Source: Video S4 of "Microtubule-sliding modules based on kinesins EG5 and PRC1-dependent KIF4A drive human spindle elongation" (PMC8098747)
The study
The authors film live human cells going through anaphase and test which motor proteins contribute to spindle elongation, by depleting proteins with siRNA or CRISPR and inhibiting motors with drugs, alone or in combination.

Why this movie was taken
Motors that interact with the microtubule crosslinker PRC1 were depleted one by one, with or without inhibition of the motor EG5 (kinesin-5). Here the motor is KIF4A (kinesin-4). Human RPE-1 cells stably express CENP-A-GFP (kinetochores) and centrin1-GFP (centrosomes/centrioles), both shown in green. Top panel: KIF4A siRNA. Bottom panel: KIF4A siRNA plus EG5 inhibition with STLC (40 µM in the paper, usually added in late metaphase). White arrowheads mark centrioles in the matching figure. Swept-field confocal, one frame every 15 s; the printed clocks run from 0 to 330 s. In the matching figure time zero is anaphase onset; this is not stated for the movie. Scale bar 1 µm.

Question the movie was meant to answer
How do the kinetochores and centrosomes move over time in KIF4A-depleted cells, with and without EG5 inhibition?

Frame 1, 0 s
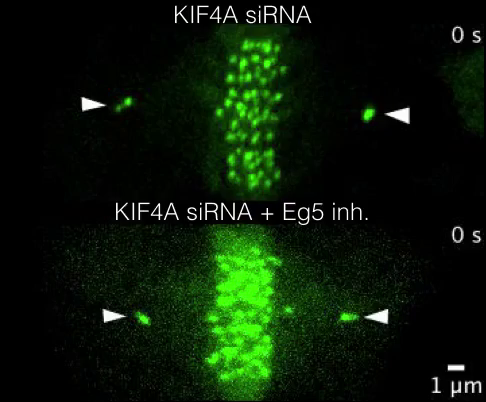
Each human cell here has a bipolar spindle at the point of separating its chromosomes. CENP-A-GFP marks the centromeric chromatin beneath each kinetochore, and centrin1-GFP marks the centrioles at the two poles; the microtubules linking them are unlabelled. In normal anaphase, kinetochore fibres shorten and draw chromatids poleward (anaphase A), while antiparallel midzone microtubules, crosslinked by PRC1, slide apart and push the poles away from each other (anaphase B). EG5, a four-headed kinesin, can drive that sliding. KIF4A, brought to the overlaps by PRC1, walks toward plus ends and is known to restrain microtubule growth, so it could both slide microtubules and set overlap length (shown with purified proteins, PMC6616649). The test is whether the poles still separate without KIF4A, and without KIF4A and EG5 activity together.

Both cells are in late metaphase or at anaphase onset: their kinetochores still form one band about 4 µm wide, not two separated sets, midway between the centriole pairs. Sister centromeres lie about 1.3 µm apart with KIF4A depletion alone but nearer 1.9 µm with EG5 also inhibited, so that cell may already be parting its chromatids; its near-saturated signal makes this tentative. The poles lie about 14.6 µm apart in the first cell and 12.2 µm in the second; drug action or ordinary cell variation could explain the shorter spindle. One spot in the inhibited cell sits poleward of the plate, possibly a misaligned kinetochore.

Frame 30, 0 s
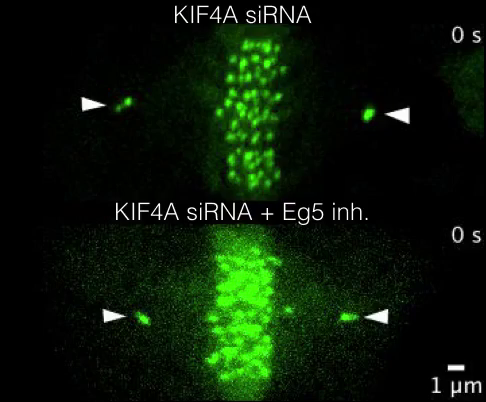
Neither spindle has advanced: the clock still reads 0 s, and every CENP-A-GFP and centrin1-GFP spot is exactly where it was. This is the same recorded instant held on screen, so the stillness does not mean that the chromosomes or poles have paused. In living cells, kinetochores and centrosomes would normally shift at least slightly within one 15 s sampling interval.

The interval therefore says nothing yet about whether loss of KIF4A, alone or with EG5 inhibition, slows spindle elongation. The pole separations of about 14.6 µm and 12.2 µm remain the starting lengths, and each cell's elongation is best judged against its own value.

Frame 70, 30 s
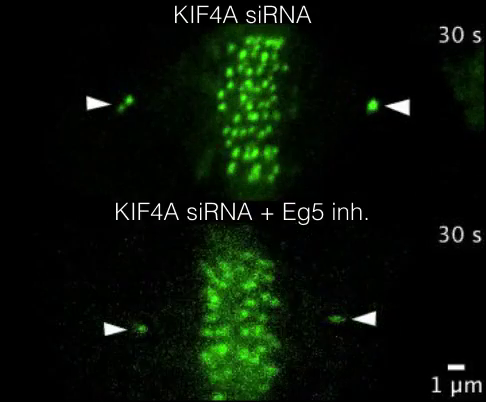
The doubly treated cell is separating its chromatids before its poles move apart. Its CENP-A-GFP spots now form two loose sets with a narrow gap between them, sisters lying roughly 2.3 µm apart. That is wider than the 0.9 µm measured in metaphase in another human line (PMC7924949) and than the 1.3 µm in the other cell here, so sister cohesion has probably been released and kinetochore fibres are drawing chromatids poleward. The spacing has widened from about 1.9 µm at 0 s, through 2.2 µm at 15 s, so this cell had probably begun anaphase by the first recorded moment.

Its poles have not separated: they lie about 11.7 µm apart, some 0.5 µm closer than before. Weak outward sliding without EG5 could explain this; in companion recordings from the same study, a cell with EG5 alone inhibited also shortened its spindle before its chromatids parted. Spindle tilt or a focus change remains possible. The isolated poleward spot is no longer distinguishable; it may have joined the others or left focus.

With KIF4A depletion alone, kinetochores remain in one band without a clear central gap and the poles stay near 14.7 µm, so neither cell yet shows elongation.

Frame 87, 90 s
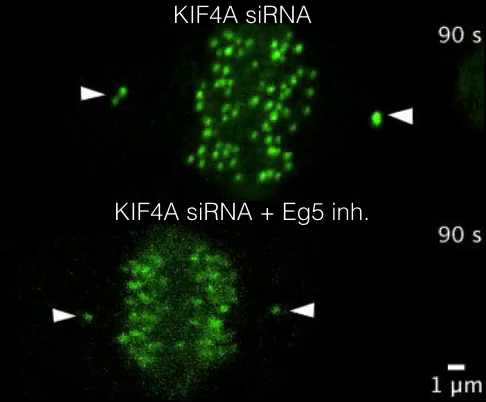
Both cells are now clearly in anaphase A. In the doubly treated cell, the two CENP-A-GFP sets have moved from about 2.3 to 4 µm apart, while centrin1-GFP shows the poles no farther apart, at about 11.3 µm. The separation therefore comes from chromatids approaching their poles by roughly 1 µm on each side, probably through kinetochore-fibre shortening, which continues without KIF4A and EG5 activity. Between 75 and 90 s this cell shifts sideways by more than 2 µm, and its diffuse outline moves with both poles, so the cell or the stage moved rather than the spindle within it.

With KIF4A depletion alone, sister spacing widens from about 1.4 µm at 60 s to 1.8 µm at 75 s, and by 90 s the sets are some 3.3 µm apart. Its poles begin to spread almost at once, from about 14.8 to 15.4 µm in the last 15 s, more than the 0.2 µm by which they had varied before. Such early elongation fits midzone sliding by EG5 once sister cohesion is gone. This cell separated its chromatids later, so equal clock times do not mean equal anaphase stages.

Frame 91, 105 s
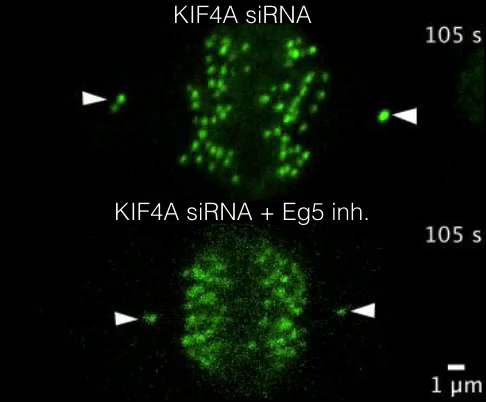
The KIF4A-depleted cell now combines anaphase A with spindle elongation. Its CENP-A-GFP sets move from about 3.3 to 4.6 µm apart, while its centrin1-GFP poles spread from 15.4 to nearly 15.9 µm. Pole separation accounts for about 40% of the gain; the rest is chromatids nearing their poles, probably by kinetochore-fibre shortening. Two successive gains bring the poles about 1 µm beyond their 75 s distance, close to 2 µm/min, consistent with midzone sliding by EG5 or other motors.

With EG5 also inhibited, the sets still separate, from about 4 to 4.6 µm, but the poles stay near 11.5 µm, so anaphase A proceeds without measurable elongation. One centromere trails in the gap, moving slightly poleward, perhaps a late-separating chromatid.

This whole cell, including its diffuse signal, shifts back by nearly 4 µm with almost unchanged internal spacing, again cell or stage displacement rather than spindle movement.

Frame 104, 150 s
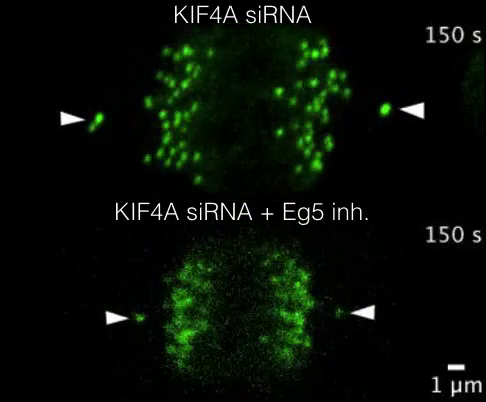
The KIF4A-depleted cell is in sustained spindle elongation, so anaphase B does not require normal KIF4A levels. Its poles spread from 15.9 to about 17.3 µm, while its CENP-A-GFP sets part from 4.6 to roughly 8.2 µm. Pole separation supplies about 40% of that gain, and the chromatids moved about 1 µm nearer their poles. At nearly 2 µm/min the poles keep the pace they reached when the chromatids first parted, with uneven single steps, so there is no clear acceleration. This fits continuing antiparallel sliding in the midzone, probably driven by EG5 and other motors. Two centromeres trail one set by about 2 µm from 120 s but still travel poleward, perhaps slowed by imperfect attachments.

With EG5 also inhibited, the sets move from 4.6 to about 6.5 µm apart, mainly by anaphase A. The poles gain only about 0.5 µm, to 12 µm, a tentative figure because the centrioles are faint. Although this cell began separating its chromatids earlier, it has elongated less, consistent with EG5 and KIF4A sharing the sliding work. EG5 loss alone is a poor explanation: in a companion recording from the same study, a cell with only EG5 inhibited shortened first but then lengthened by some 10 µm after its chromatids parted. That too is a single cell.

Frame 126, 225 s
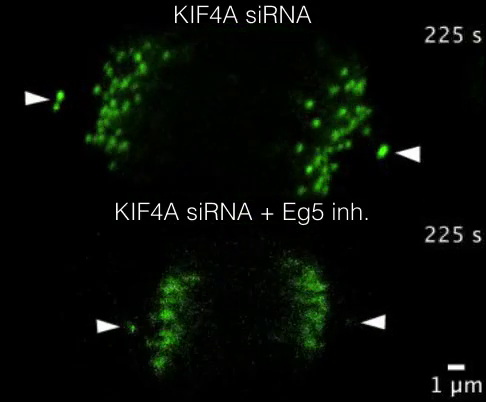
The KIF4A-depleted cell is now in full anaphase B: its centrin1-GFP poles spread from about 17.3 to 19.7 µm, nearly 2 µm/min. The rate is unchanged from the previous interval, as expected if midzone antiparallel sliding continues, probably with EG5 contributing. Its CENP-A-GFP sets part from about 8 to 13 µm, so pole separation supplies nearly half the gain and anaphase A the rest. The trailing centromeres still move poleward with their set. Poles and chromatid sets also rotate together by roughly 11°, perhaps through uneven cortical pulling on astral microtubules or whole-cell turning.

With EG5 also inhibited, the sets move from about 6.5 to 8.6 µm apart, and the poles reach roughly 13 µm, gaining about 1 µm unevenly. The far centriole is barely detectable, but the tentative rise at 150 s now looks more like slow elongation. Residual EG5 activity, other midzone motors or cortical pulling could drive it. This spindle is less than 1 µm longer than at the start, whereas the other is about 5 µm longer.

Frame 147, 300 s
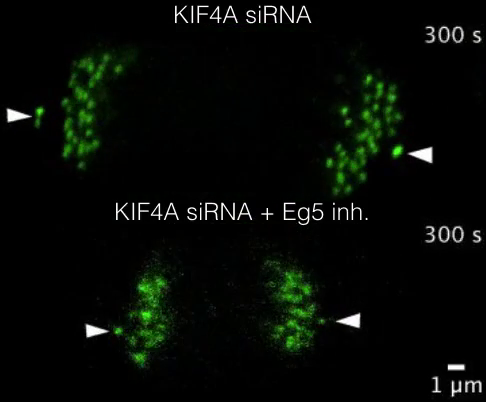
The KIF4A-depleted cell keeps elongating its spindle: its centrin1-GFP poles spread from about 19.7 to 21.6 µm, roughly 1.5 µm/min, slightly slower than before. Its CENP-A-GFP sets part from 13 to 17 µm, pole separation supplying about half the gain. The trailing centromeres gain a little on their set: one of the two has largely merged with it, and the other's lag has shrunk from about 2 µm in mid-anaphase to 1.4 µm, so they are delayed rather than left behind. Sliding at the midzone still seems effective without normal KIF4A levels, probably through EG5 and other motors.

With EG5 also inhibited, elongation has not continued. The poles draw closer, from about 13 to 12 µm, mostly by 270 s, and the sets stall near 8.5 to 9 µm as chromatids edge toward the poles. The slow elongation I proposed at 225 s was therefore not sustained, and may partly have been uncertainty over the faint centriole. The shortening could reflect weak outward force or spindle tilt; a sudden brightening at 255 s hints at a focus change. Relative to their starts, one spindle has gained about 7 µm, the other none, consistent with overlapping roles for EG5 and KIF4A.

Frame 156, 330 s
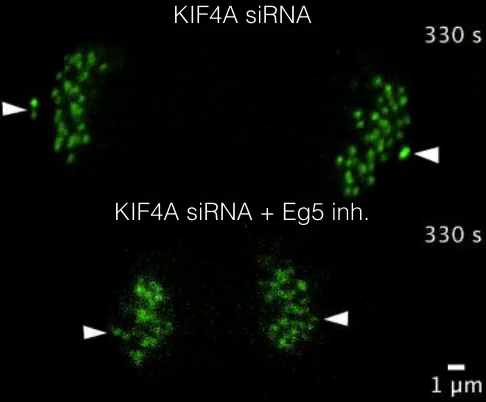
The KIF4A-depleted cell is still in anaphase B. Its centrin1-GFP poles move from about 21.6 to 22.4 µm apart, holding near 1.5 µm/min, so midzone sliding is probably still under way. Its CENP-A-GFP sets part from 17 to just over 18 µm; pole separation now supplies most of that gain, while chromatids edge only slightly nearer their poles as anaphase A runs down. The trailing centromeres still follow their set, only about 1.3 µm behind.

With EG5 also inhibited, the spindle stays short. The poles lie near 12 µm with no measurable change, and the chromatid sets slip from about 8.7 to 8.4 µm apart. Slight tilt or a small inward recoil of the sets could explain that, but one centriole is barely visible.

One spindle ends nearly 8 µm longer, the other about as long as it began. This fits EG5 and KIF4A acting redundantly. A companion recording of a cell with EG5 alone inhibited did elongate its spindle, which makes EG5 loss alone an unlikely cause, but one cell per condition cannot establish it.

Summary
In anaphase, kinetochore fibres draw chromatids poleward (anaphase A), while antiparallel midzone microtubules, crosslinked by PRC1, slide apart and lengthen the spindle (anaphase B). Motors and microtubules are unlabelled here; CENP-A-GFP and centrin1-GFP report only what moves.

At 0 s both cells had bipolar spindles, with poles about 14.6 µm apart after KIF4A depletion and 12.2 µm with EG5 also inhibited. The doubly treated cell was probably already parting its chromatids and did so clearly by 30 s; the other followed at 75–90 s.

The KIF4A-depleted cell then combined both movements: its poles began spreading as soon as its chromatids parted, held close to 2 µm/min until about 225 s, slowed to about 1.5 µm/min and reached 22.4 µm at 330 s, with chromatid sets about 18 µm apart. In the doubly treated cell, chromatids still travelled poleward, but the poles dipped to 11.3 µm, rose uncertainly to 13 µm at 225 s, and returned to 12 µm, leaving the sets 8.4 µm apart. Anaphase A thus went ahead where net elongation failed.

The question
In the KIF4A-depleted cell, kinetochores move to the poles and the centrosomes move apart by nearly 8 µm. With EG5 also inhibited, kinetochores still approach the poles but the centrosomes gain no lasting separation. The 0, 105, 225 and 330 s frames show this. The movie answers the descriptive question clearly for these two cells, although the faint centriole makes late pole distances in the doubly treated cell uncertain.

It answers only partly what the motors do. The result fits KIF4A and EG5 sharing the elongation work. This movie lacks EG5 inhibition alone, but a companion recording from the same study shows such a cell: its spindle shortened before its chromatids parted, then lengthened by some 10 µm, so EG5 loss alone is an unlikely cause. In another companion recording, a photoactivated tubulin mark in the midzone lengthened and began to split in a control cell but stayed about 2 µm long in a doubly treated one, which supports lost sliding. These too are single cells, and depletion efficiency is not shown here.

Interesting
1. Chromatids end about 2 µm from their poles in both cells, despite very different spindle lengths. Anaphase A may run to a similar endpoint regardless of elongation. I am moderately sure, given the faint centriole and because chromatids in the longer spindle were still edging poleward at the end. Tracking kinetochore-to-pole distance in 3D, aligned to chromatid separation, across many cells would test it.

2. In the KIF4A-depleted cell, two centromeres lag their set from about 120 s. They still move poleward; one largely merges with the set, and the other's lag shrinks from about 2 to 1.3 µm by the end. The lag is clear; the cause is a guess. Merotelic attachment is possible, as are poorly compacted arms, since KIF4A promotes condensin I loading on chromosomes (PMC11790958). Labelled microtubules and DNA, plus rescue with siRNA-resistant KIF4A, could separate these.

3. In the same cell, one centriole pair turns steadily from about 40° to about 90° to the spindle axis, far more than the spindle's roughly 11° rotation. The spacing of its two centrioles stays near 0.65 µm in projection, so a changing tilt in depth is the less likely explanation. Astral pulling could twist the centrosome. 3D centriole imaging with and without dynein inhibition or cortical ablation would tell.

